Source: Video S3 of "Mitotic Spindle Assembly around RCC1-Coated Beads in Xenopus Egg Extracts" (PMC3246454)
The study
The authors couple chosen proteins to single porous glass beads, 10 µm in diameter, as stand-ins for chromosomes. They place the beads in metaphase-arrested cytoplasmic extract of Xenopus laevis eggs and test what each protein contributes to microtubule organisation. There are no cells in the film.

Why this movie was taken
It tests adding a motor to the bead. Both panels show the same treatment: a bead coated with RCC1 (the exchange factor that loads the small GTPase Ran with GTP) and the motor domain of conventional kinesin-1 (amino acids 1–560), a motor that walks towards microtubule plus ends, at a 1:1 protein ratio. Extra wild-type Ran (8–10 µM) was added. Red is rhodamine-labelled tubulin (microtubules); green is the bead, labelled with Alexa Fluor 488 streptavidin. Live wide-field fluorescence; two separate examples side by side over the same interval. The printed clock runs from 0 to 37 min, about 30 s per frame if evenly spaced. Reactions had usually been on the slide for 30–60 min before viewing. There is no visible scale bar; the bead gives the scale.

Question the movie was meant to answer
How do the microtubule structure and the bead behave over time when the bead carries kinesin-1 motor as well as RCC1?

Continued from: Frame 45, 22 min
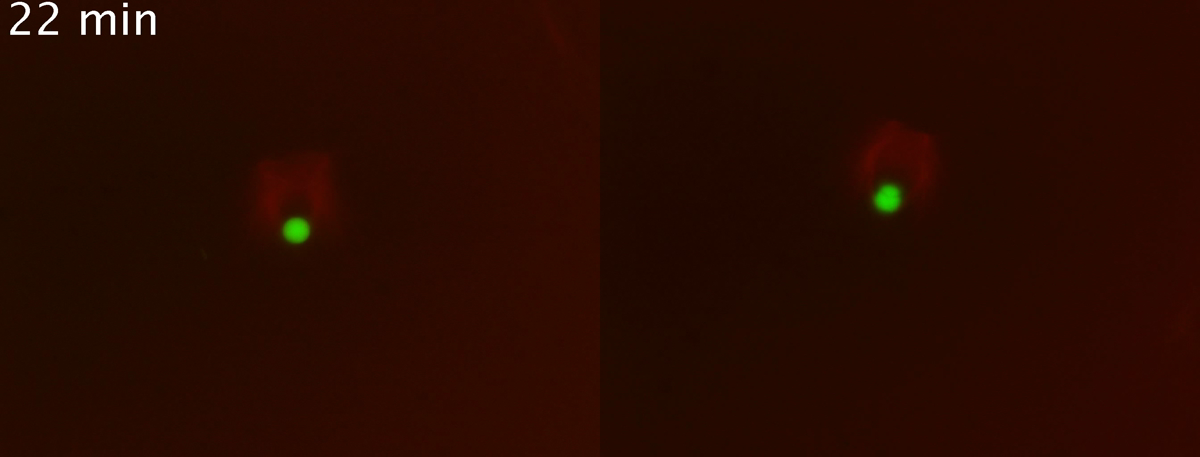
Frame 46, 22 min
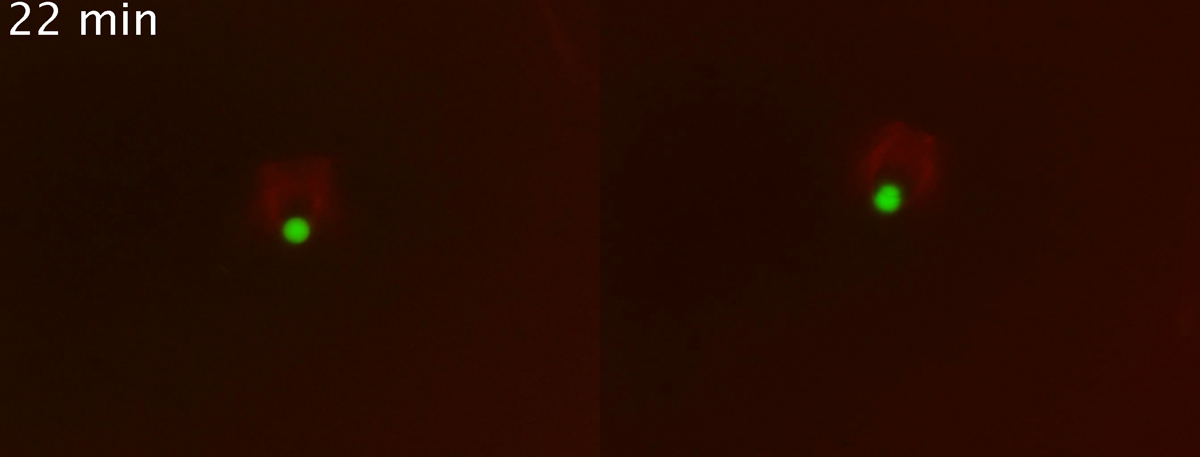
Neither array changes its organisation over this short interval, so the convergence of the last few minutes is not proceeding at a steady rate. In the left array, two arms still flank the bead around a dim space. Its tips stay roughly 25–27 µm apart and about 30 µm from the bead, with shifts of no more than about 2 µm that blurred tips could account for. The fast swing of its left arm has therefore ended for now, consistent with bundle cross-links and bead-bound kinesin-1 again resisting closure by minus-end clustering.

The right array may turn slightly further: both corners shift about 2–3 µm in the same rotational sense around a stationary bead, at an unchanged distance and about 15 µm apart. Uneven kinesin pushing on its two arms would fit, but so would tilt or flow. The left array looks slightly fainter only as its background dims too, and the right array does not fade, so there is no sign of microtubule loss here.

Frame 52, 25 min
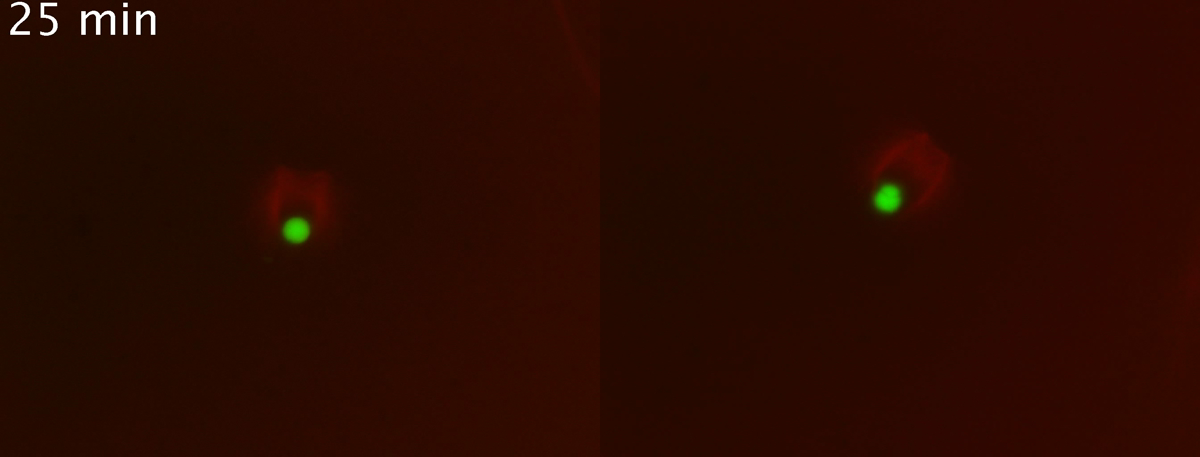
The left array takes another step toward a single outer focus, this time while shortening. Its tip gap narrows from roughly 25 to 17 µm and the V from about 52° to the low 40s, and the tips draw in from about 28–29 to 24 µm from the bead, the right one mostly after 23 min. This weakens my fixed-radius reading at 22 min for this array. Minus-end clustering, probably by dynein, may now be outweighing outward pushing by bead-bound kinesin-1, or the bundles may be losing polymer at their ends; tilt out of the focal plane could also foreshorten both dimensions. Two arms still flank the bead around a dim space.

The right array mainly turns, by about 20° around its stationary bead. Its corners remain about 28 µm away and close only slightly, to about 13 µm. Turning as a unit suggests cross-linked arms whose contacts slip around the bead surface, perhaps through uneven kinesin pushing, although flow could contribute.

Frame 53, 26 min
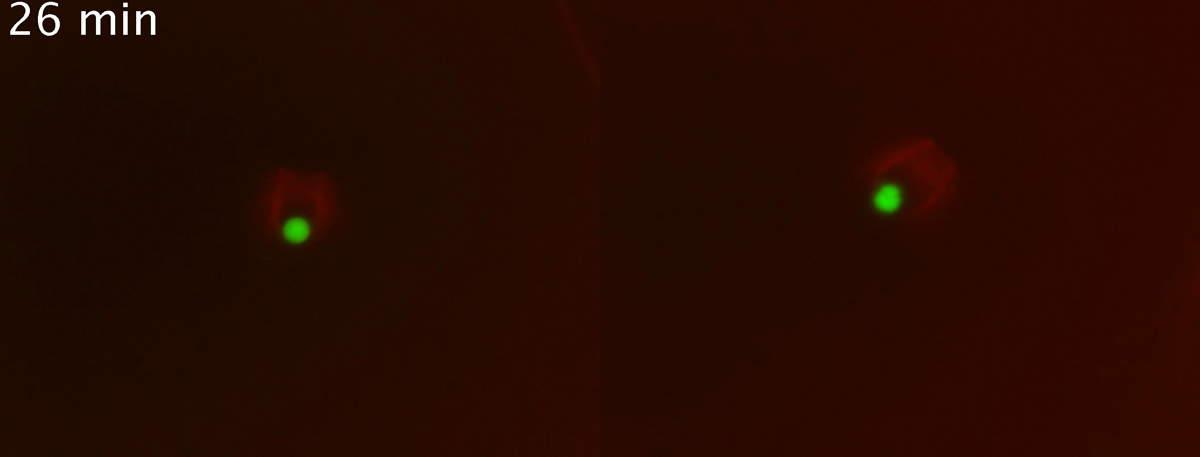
The right array keeps turning around its bead while the left array pauses again, so the two are not driven in step. In the right array both corners shift about 3–5 µm in the same sense as before, roughly 7–10° around a stationary bead. They stay about 27–29 µm from it and about 13 µm apart, a difference from 25 min too small to count as closure. Continued turning in one direction argues against random jitter and fits a cross-linked array whose two arms keep slipping around the bead, probably because bead-bound kinesin-1 pushes harder on one side, though local flow or tilt could also contribute.

The left array holds its tips about 16–17 µm apart and 24 µm from the bead, so the shortening seen by 25 min has neither continued nor reversed. Stable length gives no sign of progressive polymer loss, and the slight dimming comes with a darker background. Both beads remain outside their arrays, at the open, probably plus-end side.

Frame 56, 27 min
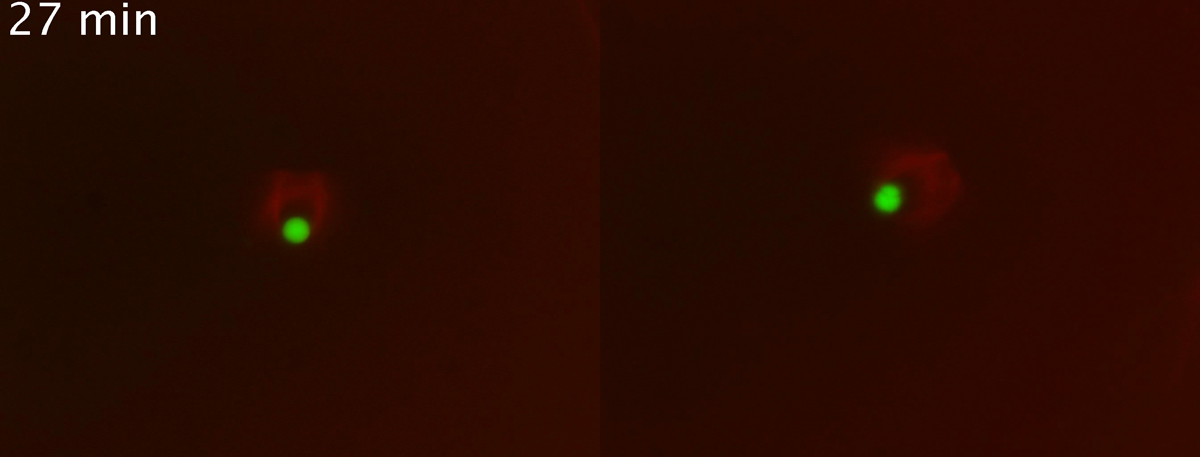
The right array goes on turning around its stationary bead as one linked unit. Both corners swing about 6 µm in the same sense as before, roughly 13–15°, yet stay about 28 µm from the bead and 13 µm apart. The same direction over several intervals, with no such turn in the left array, fits a lasting asymmetry, probably bead-bound kinesin-1 pushing harder on one arm, though local flow or tilt remains possible. Polymer now curves more hazily around the dim space, so the arms may be loosening or leaving focus; this alone does not show microtubule loss.

The left array remains paused, with tips about 17 µm apart and little change in length. A bundle linking its two arms shows more clearly across the array, leaving two short horns beyond it. Such a cross-link could resist final fusion of the probable minus-end foci, although a slight focus change could also reveal it.

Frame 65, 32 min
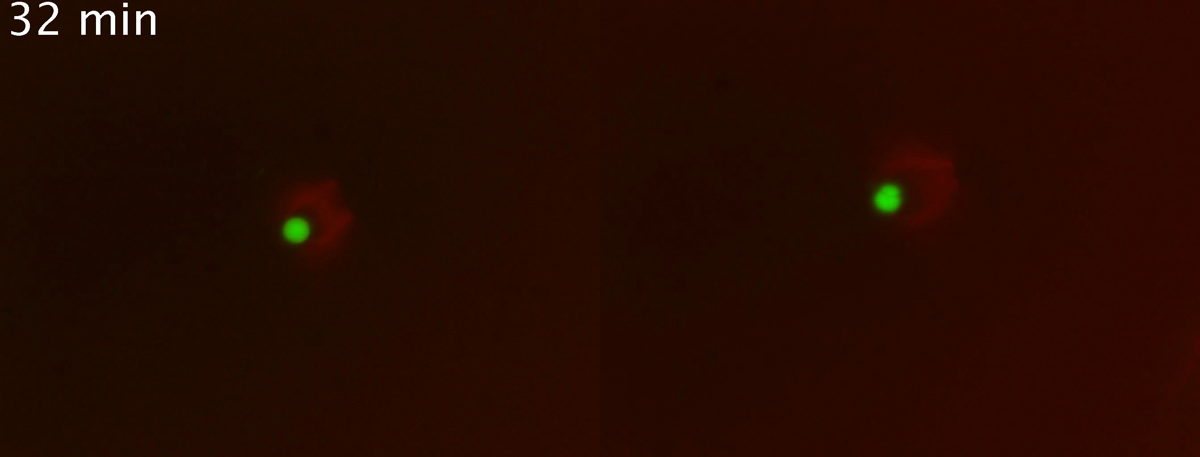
The left array now turns around its stationary bead as one linked unit, much as the right array did earlier. It barely moves until about 28 min, then rotates roughly 50° by 32 min, fastest near the end. Its tips stay about 15–16 µm apart and 22–24 µm from the bead, with both arms still at the bead's flanks. The two horns sharpen around a notch while the bundle joining them persists, so the probable minus-end foci have not fused. Bead-bound kinesin-1 could drive this by pushing unequally on the two arms, their contacts slipping around its surface. Flow is a real alternative: a small fluorescent speck 20–30 µm from the bead travels about 75° around it in the same sense, and starts before the array does. A single speck cannot show whether the surroundings carry the array or the array drags them.

The right array turns only about 10° further by 30 min, then swings back by roughly 5°. Its corners come closer, from about 11–12 to 8 µm, because the trailing corner moves more than the leading one and then draws in by about 3 µm, which tilt could also produce. My 27 min contrast between a lasting asymmetry in the right array and none in the left no longer holds: turning starts and stops in both, at different times. One-sided attachment appears stable while its orientation is not.

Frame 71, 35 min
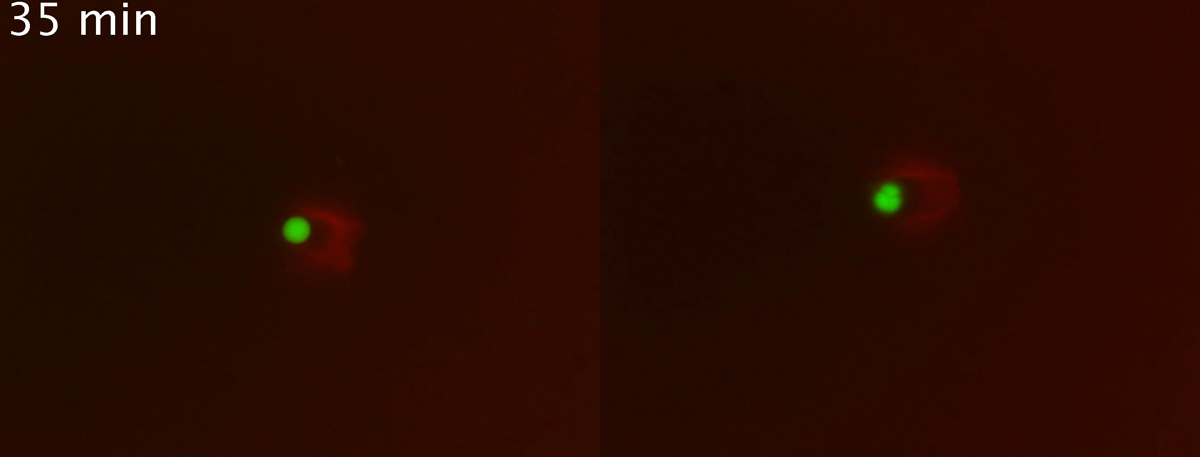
The left array finishes its turn around the stationary bead as a linked unit, then stops. It swings roughly 45° in the same sense as before, at about 40° per minute for the first minute, then slows and barely moves after 34 min. Its tips stay about 15–17 µm apart, still bridged, but lie 2–4 µm farther from the bead, at about 25 µm. Turning while holding their spacing fits cross-linked arms slipping on bead-bound kinesin-1 until pushing evens out. The surroundings move too: the speck just outside the array travels about 60° the same way, at about 10 µm/min, and does not stop when the array does. At the fastest stage the array outpaces it, so simple passive carriage is not the whole explanation, unless flow differs with depth. The slight lengthening argues against steady polymer loss after the 25 min shortening, though reversed tilt could mimic it.

The right array turns only about 10°, mostly late, and narrows by perhaps 4 µm. Its corners now merge into a rounded outer end about 27 µm from the bead, with finer bundles running from there to both flanks. That would fit further minus-end clustering toward one pole, but polarity is unlabelled and focus could sharpen these bundles. Both arrays remain one-sided and attached.

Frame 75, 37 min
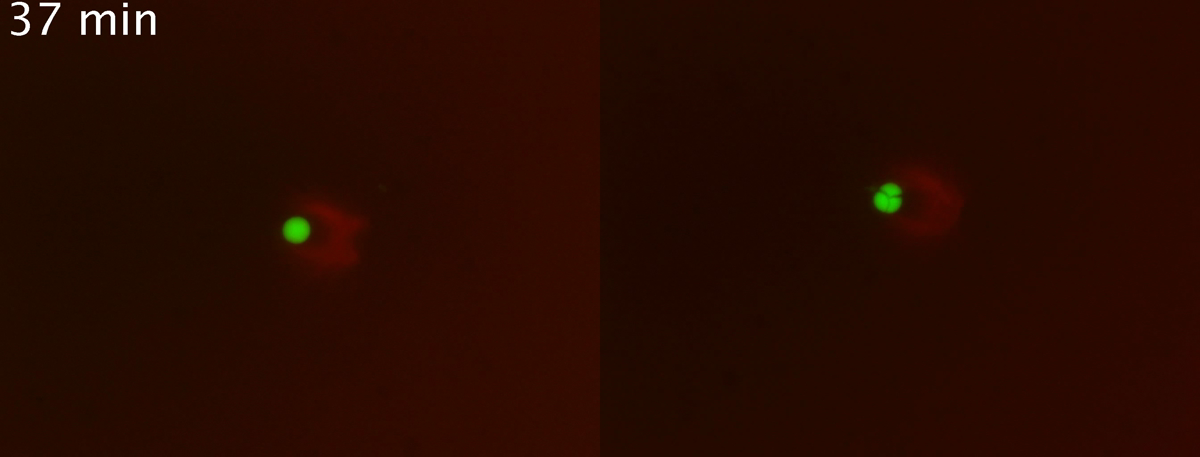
Both arrays end the film as one-sided fans joined to stationary beads. In the left array, one horn swings about 3 µm back against the earlier turn, mostly in the last half minute, while the other shifts 1–2 µm the same way. The gap stays near 15–17 µm, still bridged and about 25–27 µm from the bead, so cross-links probably still hold the presumed minus-end foci apart. The speck outside it keeps circling in the old direction, so any flow there no longer turns this array.

The right array turns another 10–15° in its usual sense, mostly by 36 min, and keeps a blunt outer end about 27–29 µm away. In the last frame its bundles blur as the bead's lobes sharpen, a focus shift that weakens the fine bundles and merged pole I described at 35 min. The clefts between the lobes keep their orientation while the array turns, so the array slips around a bead that does not roll.

Overall, both arrays became persistently one-sided, whereas companion spindles around RCC1-only beads, or beads with RCC1 and immotile kinesin, keep polymer on all sides. Bead-bound kinesin-1 holding plus ends near the bead, opposed by dynein clustering minus ends, remains the likeliest cause, but polarity is unlabelled. Each bead shifts less than 1 µm in 37 min, as if held to the glass, so the array moves rather than the bead.

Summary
Bead-bound RCC1 makes Ran-GTP, which in egg extract is known to promote microtubule assembly, while bead-bound kinesin-1 should walk toward plus ends and push minus ends away. At 0 min polymer already surrounds both beads in multi-cornered arrays. The right array shifts off to one side by 3 min. The left stretches into a spindle-like form by 5 min, then slides off its bead by 9 min. From 10 min the left array's arms fold toward each other: its tips are about 42 µm apart at 12 min, 35–38 µm at 17 min and 17–19 µm at 25 min. The right array narrows less regularly. After 10 min tips mostly lie 24–33 µm from the bead, as expected if kinesin-1 holds plus ends near it while dynein-like motors cluster minus ends, though polarity is unlabelled. Folding comes in bursts, and both arrays turn around stationary beads, the left by almost 100° between 28 and 34 min. At 37 min both are one-sided fans, the left still two-horned.

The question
The movie clearly shows the behaviour: polymer surrounding the bead (0 min) becomes a one-sided array (12 min), then a narrower fan (25 and 37 min), with the bead beside the presumed plus ends and arms reaching its flanks. Association is stable although symmetric bipolarity is not. The companion movies make motor activity the likeliest cause: a spindle around an RCC1-only bead stays two-poled while the bead shifts within it, and with RCC1 plus immotile kinesin-1 (R203K) the bead stays central for 49 min. Two cautions remain. An RCC1-only bead can also carry a one-sided array, as in the companion monopolar movie, where the bead itself travels. And both beads here shift less than 1 µm, possibly because they are held to the glass, so their lack of oscillation cannot safely be credited to kinesin. Fixed chromosomes in egg extract also had less stable poles (PMC10284841). Neither array clearly reaches one focused pole: the left keeps two bridged horns, and the right's rounded end is blurred by focus.

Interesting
First, one side of each bead stays nearly bare although RCC1 presumably coats it all round (left from about 17 min, right from about 5 min), whereas polymer surrounds the control beads. Kinesin-1 may clear new microtubules, or assembly may depend on existing ones. The bareness is fairly certain, its cause is not. Imaging EB1 comets and a Ran-GTP sensor would separate these.

Second, linked arrays turn around their beads in bursts (right about 70°, mainly 17–27 min; left 28–34 min). The right bead's clefts keep their orientation, so that array slips around a bead that does not roll. Unequal pushing on the two arms could do this, but a spindle around an RCC1-only bead also turns, by about 90° in 24 min, so kinesin is not required for turning. Near the left bead a speck circles the same way from about 26 min, before, during and after the array's turn, so the surroundings move too. Cytoplasm and microtubules are known to move together in egg extract asters (PMC7759381), so cause and effect are open. Many tracer particles at several depths, and varied kinesin density, would help.

Third, the left array's horns stay bridged about 15–19 µm apart from 25 min, despite large rotation. Cross-links, perhaps Eg5, may resist pole fusion. The spacing is moderately certain, since tilt affects it. Eg5 or dynein inhibition during 3D imaging with NuMA labelling would test this.

